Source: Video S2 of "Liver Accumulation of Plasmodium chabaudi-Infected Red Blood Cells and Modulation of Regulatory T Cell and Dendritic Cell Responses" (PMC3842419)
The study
The authors infect mice with the rodent malaria parasite Plasmodium chabaudi chabaudi AS and use intravital microscopy, together with tissue and cell assays, to study infected red blood cells and immune cells in the liver.

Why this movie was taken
It is the day 21 time point of a set that also includes mice at day 7 of infection and uninfected mice freshly injected with infected red cells. A B10.PL mouse was infected with mCherry-expressing parasites; on day 21 (label "INF d21") it was anaesthetised, and one exposed liver lobe was filmed on a spinning disk confocal microscope (20X objective; stacks of 7 to 10 planes, 2 µm apart). Red: mCherry parasites, marking infected red cells. Green: FITC-dextran, injected intravenously to show blood vessels (the movie caption says just before imaging; a figure legend says just after). Single panel. Printed clock 0.0 to 29.0 min, 146 frames, so about 12 s per frame. Grid squares 20 × 20 µm; axes run to about 360 µm.

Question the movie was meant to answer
At day 21 of infection, are infected red cells seen in the liver, where are they, and how do they behave over time?

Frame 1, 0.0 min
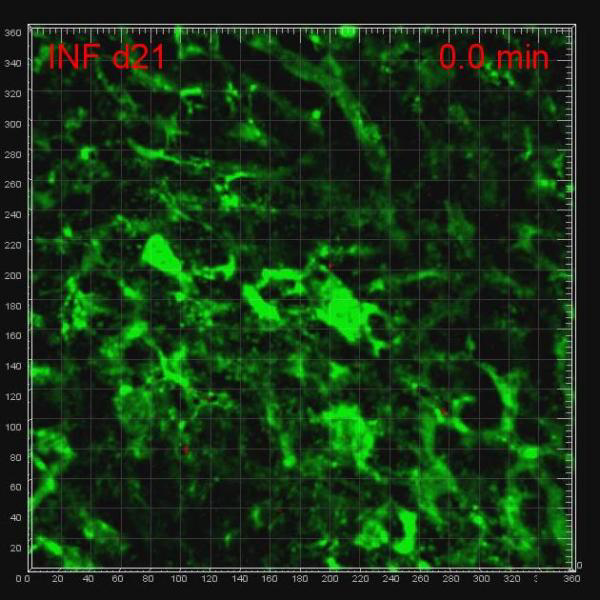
The liver filters blood through sinusoids, narrow channels lined by leaky, fenestrated endothelium and patrolled by resident macrophages, the Kupffer cells, which trap and engulf particles and damaged red cells. *P. chabaudi* multiplies inside red cells, so every parasite that passes through the liver comes within reach of these phagocytes. In C57BL/6 mice, blood parasitaemia of the AS strain peaked at about 25% on day 8 and fell below 1% by day 13 [PMC6624958], and another study saw a second peak around day 17 [PMC3141041]. Day 21 therefore lies after the main peak, perhaps soon after a relapse, and the movie asks whether any infected cells remain in the liver, and whether they flow, stick or sit inside other cells.

At the start, infected cells are scarce: only a handful of small, dim mCherry spots lie among the tissue, most a few micrometres across, about right for a parasite or its remnant inside a red cell. Several sit beside or at the edge of dextran-filled structures, suggesting a place in or next to sinusoids, but one frame cannot separate a flowing cell from an arrested or engulfed one.

The dextran outlines some branching vessels but is patchy, with compact, intense patches and fine granules. Those patches may be wider vessel segments, pooled plasma, or dextran taken up by Kupffer or endothelial cells. Patchiness alone does not show blocked flow, since the thin stack cuts vessels obliquely.

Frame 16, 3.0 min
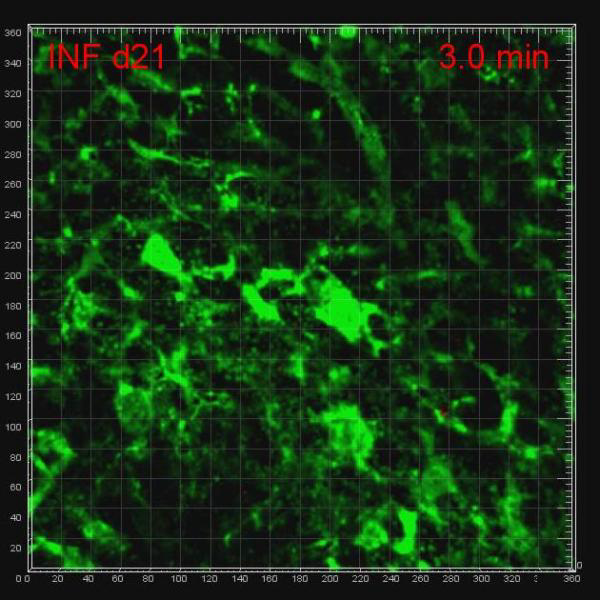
At least one parasite-bearing object is held in place in the liver rather than flowing. The mCherry spot at a dextran-bright vessel fork stays within a few micrometres of the same place in every frame for the full 3 minutes, whereas red cells in a flowing sinusoid typically travel at tens to hundreds of micrometres per second and would be gone within one or two frames. It could be an infected cell stuck to the sinusoid wall, or a cell or parasite remnant already inside a phagocyte such as a Kupffer cell; without a cell marker the movie cannot say which.

A second, much dimmer spot about 20 µm from it comes and goes at one site from 0.2 min. Several other faint spots seen at the start drop out together after the first frame, and one, far from the fork, shows faintly again at its site. Flowing cells should keep being replaced by others elsewhere, which is not seen, so most of these look like dim, held objects near the limit of detection.

The most intense dextran patches keep their shape, which fits dextran held in cells or in slow plasma. The lower part of the long pale vessel fades and returns, probably as its focus shifts, while a pale segment running away from the fork dims by about a fifth and breaks up. A local fall in flow there is possible but not shown.

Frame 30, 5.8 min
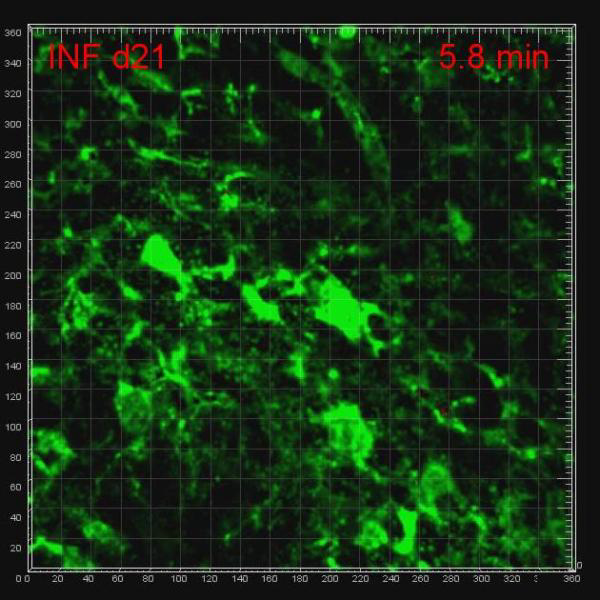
The liver keeps holding the parasite-bearing object at the vessel fork: its mCherry spot is still there after nearly 6 minutes, shifting by no more than its own width. Such long retention makes firm adhesion to the sinusoid wall or residence inside a phagocyte more likely than a brief pause in flow, though the movie cannot separate these two.

The second spot, about 20 µm away along the same faint dextran track, keeps flickering at one site and is clear in only about a third of frames. It sits in a small pocket that stays dark to dextran whether or not the mCherry shows. This fits one held object near the limit of detection better than a series of different cells. Neither spot visibly spreads, divides or approaches the other.

A pale vessel that curves past the fork around a wide dextran-free space fades by more than a third and breaks into pieces, while the most intense patches hold their shape and a pale segment elsewhere persists. The change is local, so it is not simply dextran leaving the plasma. A focal shift is the likeliest cause, though less perfusion in that vessel cannot be excluded.

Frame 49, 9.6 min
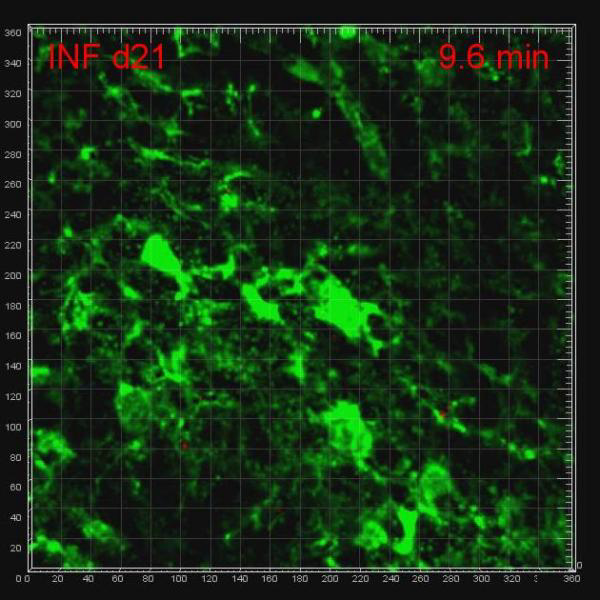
A strong parasite-derived signal passes through the liver at 7.0 min: an mCherry pair, its two parts just under 10 µm apart, appears beyond the end of the long pale vessel, on a faint dextran thread. It is seen in one frame only and is absent at 6.8 and 7.2 min, so it stayed for less than 24 seconds, unlike the held objects. It is probably one or two infected cells carried by flow, and one moving cell recorded twice during the stack is also possible. A leukocyte carrying parasite material would look similar, and a single sighting does not show how many infected cells still circulate.

The object at the fork remains held, now for over 9 minutes, and its companion still flickers in place. Both are much dimmer than the passing pair. That could mean smaller or partly digested parasites inside phagocytes, but depth or an earlier parasite stage would also dim them. The distant spot recurs from about 6.2 min and is steady from 8.4 min, beside a cluster of dextran granules. A very faint speck also recurs from about 7.4 min, several micrometres outside the largest intense dextran patch. Both lie where spots were visible at the start, so they are probably held too.

The curving pale vessel near the fork and a small dextran-filled segment near the passing pair fade strongly while the intense patches persist. This again fits focal drift, although local loss of flow would look the same.

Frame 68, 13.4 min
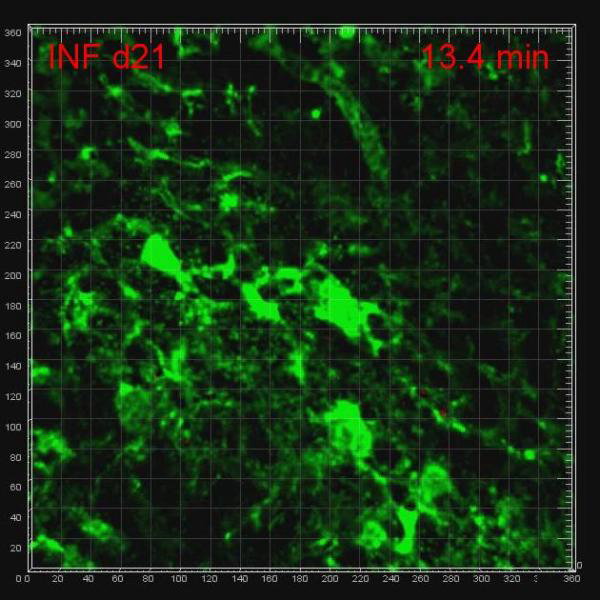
The liver's hold on its few parasite-bearing objects continues. The mCherry spot at the vessel fork has now stayed put for over 13 minutes, and its companion reappears at its old site. The distant spot is now visible in most frames, within about 5 µm of where it began, and the faint speck outside the largest dextran patch flickers in place, so both are probably held too. None travels along a vessel, which fits firm adhesion or residence in a phagocyte, but does not prove uptake. Unchanged size says little, since a blood cycle of about 24 hours leaves no room for visible growth here.

No strong pair like that at 7.0 min is seen in this interval, so passage of infected cells through this field is rare or rarely caught.

The largest dextran patches keep their outlines and stay far more intense than the long pale vessel, which probably shows dextran in plasma. This favours dextran concentrated inside scavenging Kupffer or endothelial cells, although vessel depth and thickness also affect intensity. Similar intense, branched bodies lie within paler sinusoids in this study's movie of an uninfected mouse, so they need not be a sign of infection. The long vessel's upper course changes gradually, probably through focal drift.

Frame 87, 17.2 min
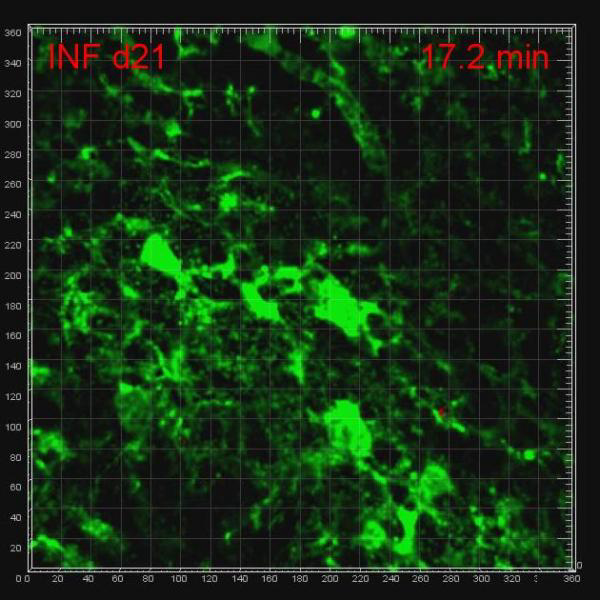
The liver is still holding its parasite-bearing objects rather than letting blood carry them away. The mCherry spot at the vessel fork has now stayed put for over 17 minutes, and its brightness and outline vary between frames with no lasting trend. The distant spot is detectable in every frame of this interval and near its brightest, tucked against the same cluster of dextran granules. Its clearer signal probably means that it has come into better focus, since nothing suggests a new arrival.

The very faint mCherry speck outside the largest intense dextran patch keeps recurring at its old site, most often from about 15.2 min. If that patch is a dextran-laden Kupffer cell, a parasite-bearing object lies close to it, but no capture is seen and the gap does not close.

Persistence does not show viability. mCherry resists acid and can outlast a parasite inside a phagocyte, so a stable spot could be a living parasite in an adherent red cell or a remnant in a digestive compartment.

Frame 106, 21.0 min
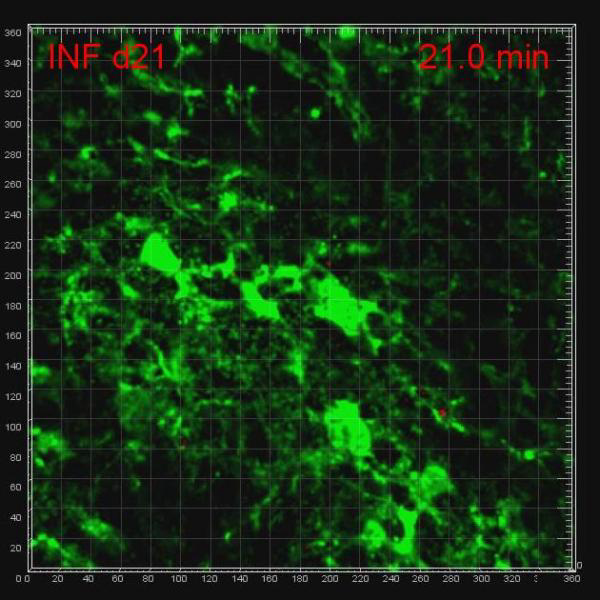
The liver still holds its few parasite-bearing objects. The faint mCherry speck beside the largest intense dextran patch recurs at the same site to 21.0 min, several micrometres outside the patch's upper margin, with no sign of being drawn in. That weakens the idea of uptake by this dextran-rich structure, although a dextran-poor cell could still hold it.

At 21.0 min the fork spot, its companion and the distant spot are also all present. The distant spot has shifted by about 6 µm since the start, but roughly half of that is shared by the dextran granules beside it, so it is mostly moving with its surroundings. This stability across separate sites fits retention by adhesion or phagocytes. The companion lies in a small dextran-free pocket that persists even when its mCherry drops out, which again argues against departure.

The long pale vessel progressively fades and shortens, while a small dextran-bright structure elsewhere comes into view and the intense patches persist. Slow focal drift explains this better than vessel closure, although locally reduced perfusion cannot be excluded.

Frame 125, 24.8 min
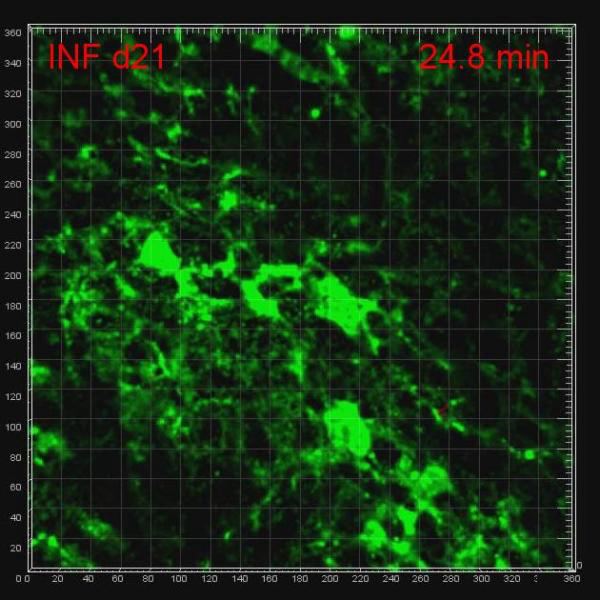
The liver still holds the parasite-bearing object at the vessel fork, now for nearly 25 minutes. Its mCherry signal ends the interval dimmer and drawn into a short diagonal streak, but its shape has varied throughout without net travel. Tissue motion during the stack, or an attached cell shifting in flow, could produce this, so the streak does not show detachment or crawling.

The distant spot is detectable in nearly every frame, faintly so at 24.8 min, which again fits retention. The companion and the speck outside the largest dextran patch recur until about 24.5 min and are not evident at 24.8 min; given their earlier flicker, this is not evidence of clearance.

The hook-shaped intense dextran structure beside the largest patch closes a break in its arm and becomes one continuous curve, open on one side, around a dark recess. The arm was already almost whole at the start and has filled in gradually, so this is probably a tilted structure coming into focus rather than a vessel refilling. A sinusoid curving around a hepatocyte or a branched scavenger cell could both give this shape. Other dextran profiles fade or break up meanwhile, which also fits slow tissue and focal drift.

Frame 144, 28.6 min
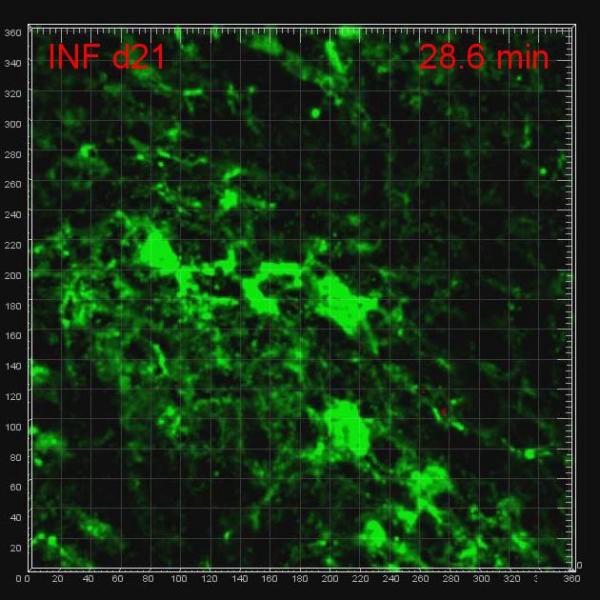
The liver keeps hold of the parasite-bearing object at the vessel fork almost to the end of the movie, now for more than 28 minutes. Its mCherry signal alternates between a streak and a compact, dim spot at the same site, so the streak was not the start of detachment. Its companion, about 20 µm away, recurs at its old site from 25.2 min and is still faintly present at 28.6 min. The distant spot dims but recurs until 28.4 min, and the speck outside the largest dextran patch until 28.2 min, so neither has clearly been cleared.

In other work, *P. chabaudi* red cells carrying mature parasites sequester mainly in liver and lung [PMC5415785], while Kupffer cells take up infected cells and debris. This study's own day 21 movie of labelled dendritic cells is captioned as showing infected red cells inside a few of them, so dendritic cells are a third candidate. Any of these could explain this retention.

The dextran-rich structures go on changing slowly: the largest patch shifts by about 1 µm, one of its processes thins, and a compact bright segment strengthens beside the upper part of the long vessel. Gains beside losses fit continued drift and give no sign of a broad perfusion change.

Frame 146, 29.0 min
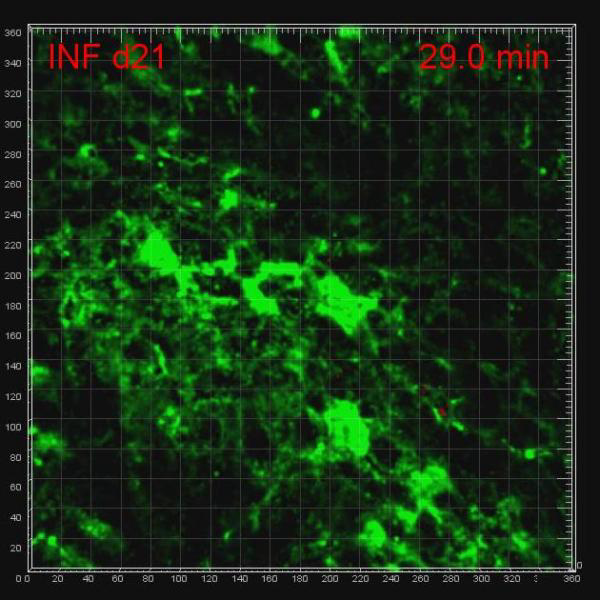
The liver ends the movie still holding its parasite-bearing objects. The mCherry spot at the vessel fork has stayed at one site for the full 29 minutes, and its slight brightening in the last two frames is within its usual flicker. Its companion is lost at 28.8 min and back in place at 29.0 min, which is better explained by one dim object flickering than by a second cell stopping at exactly the same site. A barely detectable mCherry hint outside the largest dextran patch at 29.0 min may be the earlier speck, but it is close to background, and the distant spot is not seen in these last frames.

The dextran-rich structures keep their layout, so no perfusion change is evident.

At day 21, then, this field holds a few parasite-derived signals, mostly held beside or near vessels. Firm adhesion and residence in phagocytes, whether Kupffer or dendritic cells, both remain possible. Macrophage, dendritic-cell and endothelial markers would separate them, and a viability test would show whether these parasites are alive.

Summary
The liver filters blood through sinusoids, where infected red cells can flow, adhere to the endothelium or be engulfed by phagocytes. At day 21 this field held only a few parasite-derived mCherry signals, mostly held in place. One stayed at a dextran-bright vessel fork from 0.0 to 29.0 min. Its companion, about 20 µm away, flickered at one site from 0.2 min, in a pocket that stayed dark to dextran even when the mCherry was not visible. A distant spot, seen at 0.0 min and steadily from about 8.4 min, shifted by about 8 µm over the movie, roughly half of it together with the dextran granules beside it. A very faint speck outside the largest dextran patch was visible at 0.0 min and recurred from about 7.4 min. A much stronger pair appeared at 7.0 min in one frame only, so it was there for less than 24 seconds, suggesting passage.

Intense dextran structures largely persisted, and one hook-shaped structure gradually closed a break in its arm. Pale vessels faded at different times: the one curving past the fork mostly before 10 min, the lower long vessel mostly after 14 min. The tissue also moved unevenly by up to about 4 µm, so focal drift and deformation probably explain much of this, but local loss of flow is possible. No uptake, division or directed migration was seen.

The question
Partly answered. Parasite-derived mCherry signals are present at day 21 but scarce. They lie beside or near dextran-filled structures. Most stay put: the fork object is at one site at 0.0, 5.8, 17.2, 24.8 and 29.0 min, and its companion recurs from 0.2 to 29.0 min. The distant spot is detectable in nearly every frame from 13.6 to 24.8 min. Only the pair at 7.0 min suggests passage.

In the study's day 7 movie, mCherry covers about 3% of the field at the same display threshold, against about 0.02% here. This fits a much smaller burden at day 21, but these are single fields and their display settings may differ. Signals that stay at one place also occur in the day 7 movie and in the uninfected mouse given infected cells, so short-term retention is not special to day 21.

The movie cannot show whether each signal is an intact infected red cell or a remnant, whether it is adherent or engulfed, or whether it is alive.

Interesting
1. The two recurrent fork-area objects lie about 20 µm apart. This could mark a local adhesion site, or one phagocyte or neighbouring phagocytes holding both. Confidence in retention is high, but in a shared niche low. Map many fields with Kupffer-cell, dendritic-cell and endothelial labels, and compare spacing with randomly placed spots.

2. The held objects sit beside dextran rather than inside the most intense structures, and the companion occupies a dextran-free pocket. An adherent red cell that excludes plasma dextran, or a dextran-poor phagocyte, would both fit. Dendritic cells are one candidate, since the study's own day 21 dendritic-cell movie is captioned as showing infected red cells inside a few of them. Confidence is low to moderate because the stack is thin. Deeper three-dimensional imaging with F4/80, CD11c, endothelial and red-cell-membrane labels would test this.

3. The pale vessel beside the fork object loses most of its dextran signal within 10 min, while the long vessel does not fade until later. Clearance of plasma dextran alone should dim both together, so a local cause is more likely, either drift out of the stack or reduced flow near a held object. Confidence is low. Deeper stacks with drift correction, plus direct measurement of red-cell flow in those vessels, would separate them.

